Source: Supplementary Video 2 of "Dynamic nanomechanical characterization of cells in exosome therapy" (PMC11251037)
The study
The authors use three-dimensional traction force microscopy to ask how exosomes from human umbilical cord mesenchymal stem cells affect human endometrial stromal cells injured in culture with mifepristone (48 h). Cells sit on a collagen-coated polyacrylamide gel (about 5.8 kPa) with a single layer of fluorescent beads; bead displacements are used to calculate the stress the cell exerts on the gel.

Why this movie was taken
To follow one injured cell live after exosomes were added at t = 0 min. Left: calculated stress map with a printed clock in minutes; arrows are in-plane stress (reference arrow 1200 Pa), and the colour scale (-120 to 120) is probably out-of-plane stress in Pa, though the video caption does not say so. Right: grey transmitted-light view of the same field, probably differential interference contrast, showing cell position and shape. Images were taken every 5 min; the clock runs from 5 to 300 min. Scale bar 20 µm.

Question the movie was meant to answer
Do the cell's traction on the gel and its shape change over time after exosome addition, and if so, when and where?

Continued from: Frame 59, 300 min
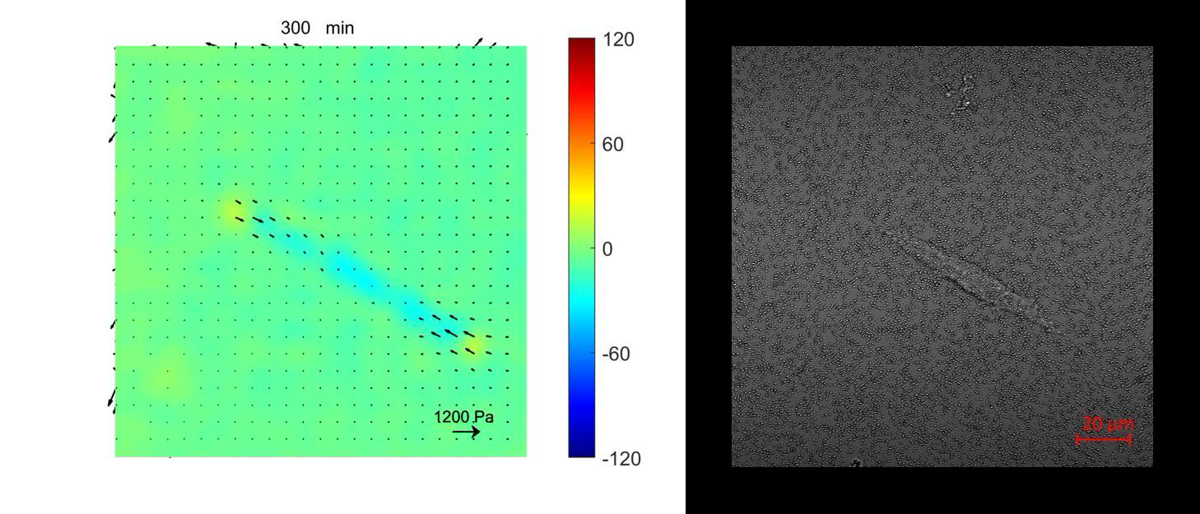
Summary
The stromal cell is probably a contractile bridge: actin-myosin stress fibres pull on adhesions at its two ends while, if positive stress means upward, the tips lift the gel and the body presses into it, a pattern also measured in migrating amoeboid cells (PMC3762859). From 5 to about 115 min the cell stayed a thin spindle roughly 100 µm long, with weak pull at its tips and modest shifts in how the processes shared the load. From 120 min the lower-right process pulled harder. At 125–145 min the other end released and re-anchored roughly 18 µm nearer the body, and by 145 min the summed in-plane stresses at both ends were nearly twice those at 110 min. They eased around 170 min, then recovered by 180–190 min, some reaching about half the reference. Between 205 and 230 min the same end moved inward again, this time keeping most of its load. It firmed up by 270 min, then partly slipped at 295–300 min as the pull fell. The opposite anchorage stayed almost fixed, leaving a visible spindle of about 70 µm, with its widest part roughly 8 µm nearer the held end but no advance there.

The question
Partly. Traction and shape both change after exosome addition. Traction is weak to about 115 min, rises at 120–155 min, dips at 165–170 min, is high again from 180 to 290 min, and by 300 min is only modestly above the early level. Shape changes mainly at one end, in steps near 125–145 and 205–230 min. The map is redrawn with new borders and edge arrows between 145 and 155 min, but the rise came first, and at 110 and 145 min the cell-free gel was at a similar level, so neither the redraw nor drift explains it. The paper's other exosome-treated cell (Supplementary Video 3) also pulls harder and shortens, by about 165 min, and rounds up by about 240–270 min, so the timing may recur. With no pre-exosome frame and no untreated control, the movie cannot show that exosomes caused either change.

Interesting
The two ends behave differently: one repeatedly slips and reloads while the other holds. This could reflect rear-front polarity, or simply stronger adhesions at one end. I am confident of the asymmetry, not its cause. Imaging labelled paxillin and actin during traction measurement, with and without exosomes, would test it.

Stronger pull appears at the holding end just before the other end lets go, and grows during the release. Rising myosin tension may therefore have torn or slid the weaker adhesions; in other cells a local rise in traction precedes adhesion sliding (PMC11217342). The lead is only 5–10 min and its first frame coincides with drift, so my confidence is moderate. Laser-releasing one end, or inhibiting ROCK at different times, could test cause.

The lifts at both ends lie roughly 10 µm or more beyond the visible tips. A scale mismatch between the views could do this, but in the other video the press under the rounded cell is about the size of the cell, which argues against a large one. Very thin processes may carry the anchorages. My confidence is low to moderate. A membrane dye and a registration check would decide.

